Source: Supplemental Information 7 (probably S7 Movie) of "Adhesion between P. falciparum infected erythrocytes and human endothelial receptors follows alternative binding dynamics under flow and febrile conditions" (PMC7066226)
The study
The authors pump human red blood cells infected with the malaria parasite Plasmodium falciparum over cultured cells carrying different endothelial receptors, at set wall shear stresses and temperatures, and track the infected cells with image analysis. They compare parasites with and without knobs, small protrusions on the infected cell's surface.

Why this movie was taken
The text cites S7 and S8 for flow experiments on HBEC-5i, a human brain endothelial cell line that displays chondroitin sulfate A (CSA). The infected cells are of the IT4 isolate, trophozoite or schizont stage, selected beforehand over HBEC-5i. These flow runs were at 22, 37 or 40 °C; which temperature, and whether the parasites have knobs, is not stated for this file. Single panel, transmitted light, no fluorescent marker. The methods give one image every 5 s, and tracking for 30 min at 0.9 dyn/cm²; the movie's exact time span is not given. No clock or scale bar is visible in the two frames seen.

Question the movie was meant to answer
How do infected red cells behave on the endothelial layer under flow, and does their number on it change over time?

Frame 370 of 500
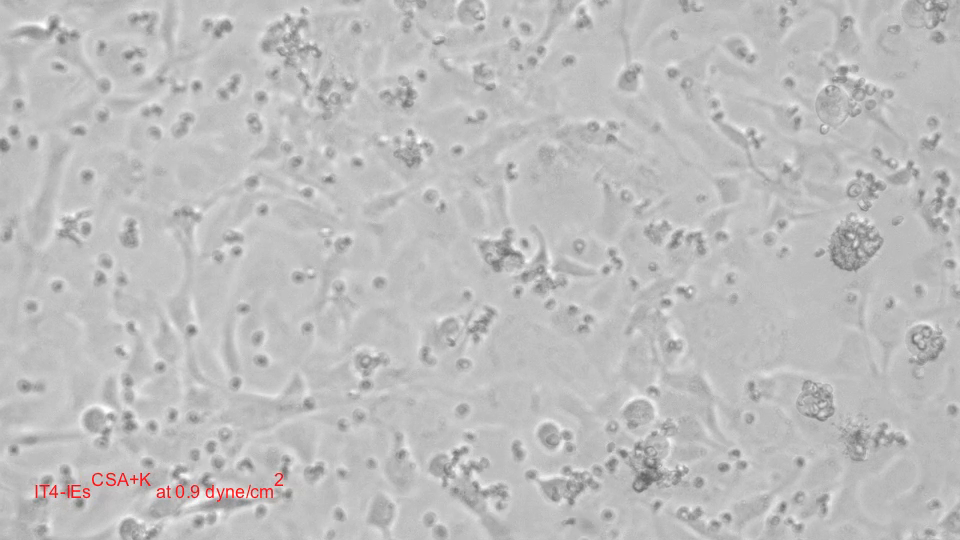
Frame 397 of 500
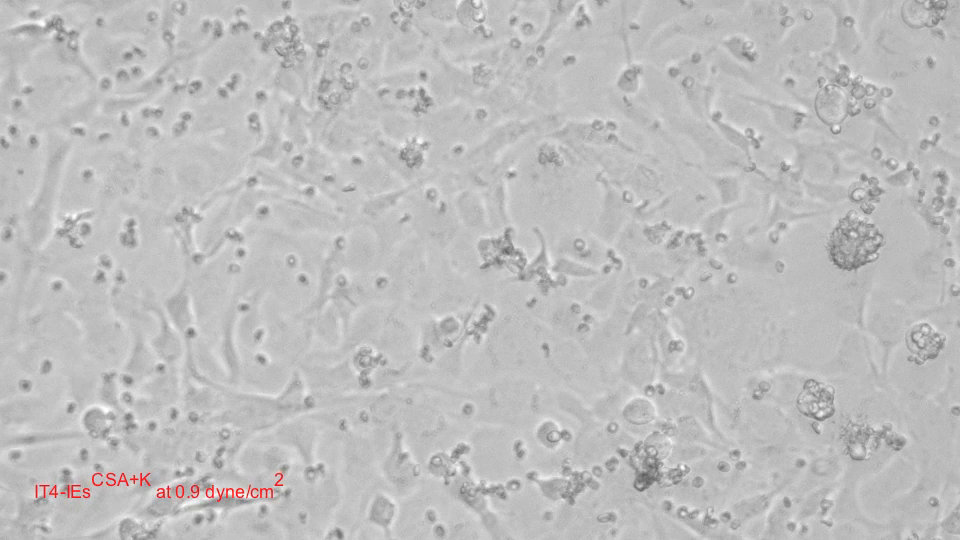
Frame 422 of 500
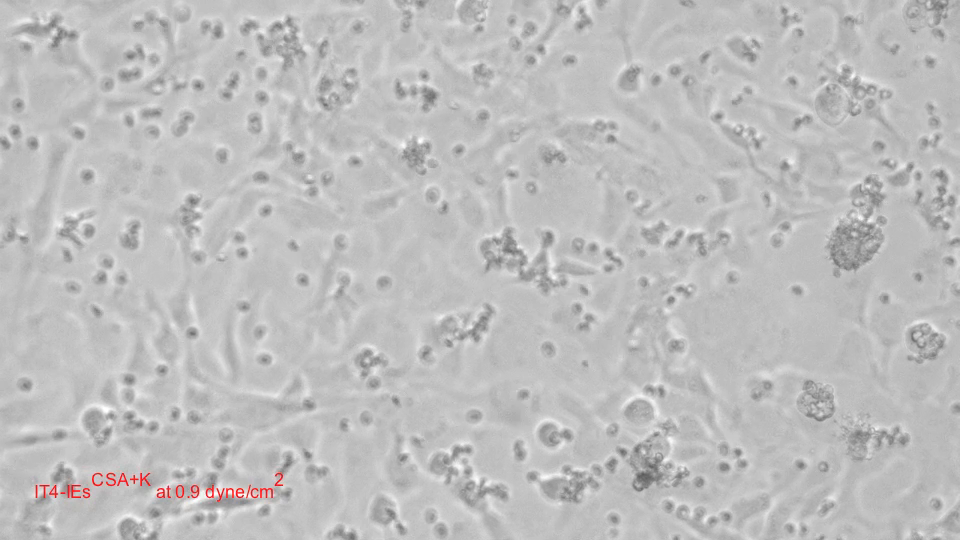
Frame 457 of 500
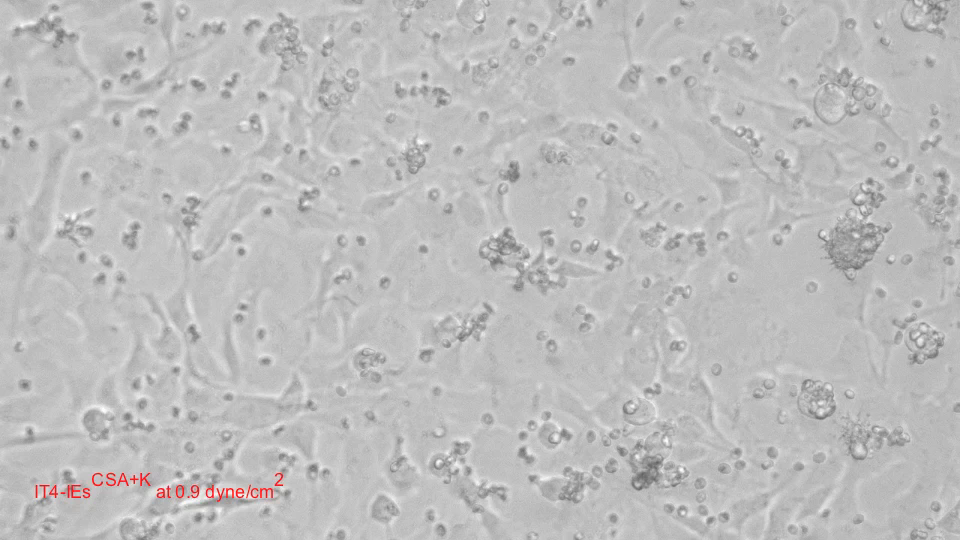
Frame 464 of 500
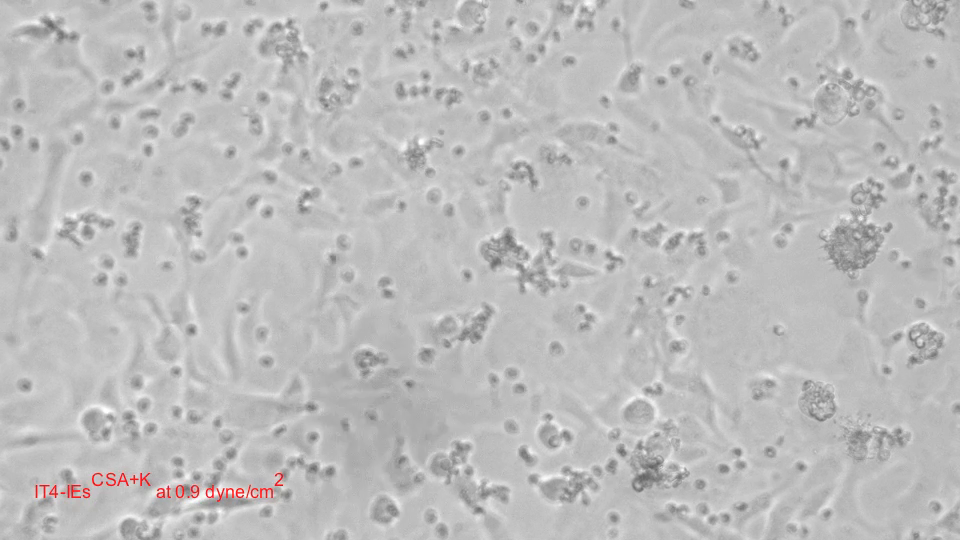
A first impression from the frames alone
The collapsed cell becomes a late capture site, fringed with red-cell-sized bodies and joined to the neighbouring cluster. Seen: through about frame 300 the collapsed cell has blebs but few clear attached red cells. Single bodies appear at its rim around 357-385. From 414 to 500 small rounded bodies fringe much of its outline, and a nearly continuous column links it to the cluster above. The adjacent gap stays nearly empty. Inference: adhesion may rise late as the dying cell's surface changes, through exposed phosphatidylserine, concentrated CSA or sticky released DNA. A raised body with growing red-cell cohesion could do the same. The notes record only a temporary capture here and stable anchoring afterwards. Some of the fringe could be blebs.

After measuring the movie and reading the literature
Dying vessel cell sprouts spikes, holds blood cells
In one movie a brain vessel cell that collapsed early sprouted fine spikes about 300 frames later and then kept two red cells at its rim to the end; whether it had really become stickier is not shown.

Whether the dying cell becomes stickier cannot be told from this movie. The stains and blockers that would decide it are absent, and the one available comparison, visits kept before and after frame 400 (0 of 4 against 2 of 4), is not significant (p = 0.21).

What is seen is still interesting. Infected red cells flow over brain endothelium. One endothelial cell contracts at about frames 46-56, carrying four or five red-cell-sized bodies onto a blebbing ball. It was therefore never as bare as the first reader thought. The ball stays rounded for nearly 300 frames. Fine radial spikes then appear, from about 342-353, and lengthen to the end. Two bodies, arriving at about 411-417 and 433-435, remain to frame 500; others at the lower rim still come and go. A stack of discs completes the bridge to the upper cluster, clear from about 465. Rim occupancy steps from about 0.1 to 0.48 near frame 420, with no such step on two neighbouring raised cells. The fringe is a mixture of endothelial spikes and red cells.

Late spikes appear in both collapsed cells examined, one here and one in the knobless movie, where the cell collapses at about 101-131, is smooth at 449-590 and spiny by 601-697. Spikes were told from blebs by eye: my roughness index is as high in the blebbed as in the spiny stage, and in the main movie it hardly rises away from captured cells. The second spiny cell kept no red cell, but its parasites bind little.

The strongest rival is plain traffic. Passing objects increase from about frame 260-300, bound objects climb throughout, other raised cells gain late contacts, and two other clustered regions enlarge by 19% and 27% while the target enlarges by 27%. Red-cell cohesion explains the bridge. Against traffic alone, the target's step comes later than the supply rise and is absent from two neighbours. Surface lipid, CSA and DNA are untested, as is death itself; the spikes could be retraction fibres.

The paper reports static adhesion and whole-field counts only. The nearest paper opened, PMC4490561, describes apoptotic monocytes that bleb and then put out thin projections. What is left as new is one spiny endothelial cell with red cells at its rim: a new case of a known kind, with cause unproven.

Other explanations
1. More arriving cells and red-cell cohesion, with no change in stickiness. For: stable blobs in the field rise steadily from 236 to 424; transient objects per frame rise from 74-104 before frame 300 to 104-138 after, and in a gap window from about 2-3.5 (frames 60-240) to 4-6; raised cells B and C also gain late contacts (B 439-472, 456-494; C 418-440, 469-500); regions F and G grow 19% and 27% between frames 317 and 497, against 27% for the target; the bridge is disc on disc. Against: supply rose from about 260-300 but rim occupancy stepped near 420; B and C show no such step; regions B, C, D, E, H and I grow little or shrink. Likelihood as main cause 0.55.
2. Surface chemistry of the dying cell (phosphatidylserine, CSA, DNA). For: late and local. Against: lower-rim cells still came off; no lasting capture in MOESM6, although its parasites bind little (field blobs only 75 to 81). Untested. 0.15.
3. Fringe bodies are all blebs. Against: several arrive from outside, pivot, leave and are replaced. 0.03 for the large bodies.
4. Focus or compression artefact. Against: sharp-frame series. Below 0.03.

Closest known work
Nearest: PMC4490561 (opened), apoptotic monocytes bleb and, as blebbing ceases, put out thin membrane protrusions. Same: blebs first, thin projections later. Differs: monocytes, death induced by ultraviolet, no flow, no red cells. What is left as new is only the sequence in an HBEC-5i flow assay with red cells at the spiny rim, in one cell.
PMC5488356 (opened): P. falciparum isolates induce apoptosis of brain and lung endothelial cells. Differs: static co-culture, asks about killing, not capture by a dying cell.
PMC6177484 (opened): fever raises phosphatidylserine on infected red cells and adhesion to CHO-CSA, reduced by annexin V. Differs: the lipid is on the red cell; no dying endothelial cell.
PMC3958005 (not opened, abstract): rosetting infected cells bind brain endothelium; relevant to cohesion.
Seven searches of titles and abstracts in open-access papers found no report of infected cells held by spikes of a collapsed endothelial cell.

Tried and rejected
Spike index: contaminated by captures in the target and, on cell B, rising late for the same likely reason (sector 1.15 to 5.03); in MOESM6 it does not separate blebs from spikes. It is not used as proof. The first MOESM6 kymograph lost the cell and was redone with a fixed centre. Automatic MOESM6 dwell events are at the top, where attached debris lies (247-405), plus one at 679-697, 1 degree, read as a spike and censored by the end. Blob counts include endothelial texture, so only trends are used. Textured area mixes spikes, spreading and red cells. A round MOESM6 cell gave no usable spike index. Checks failed.

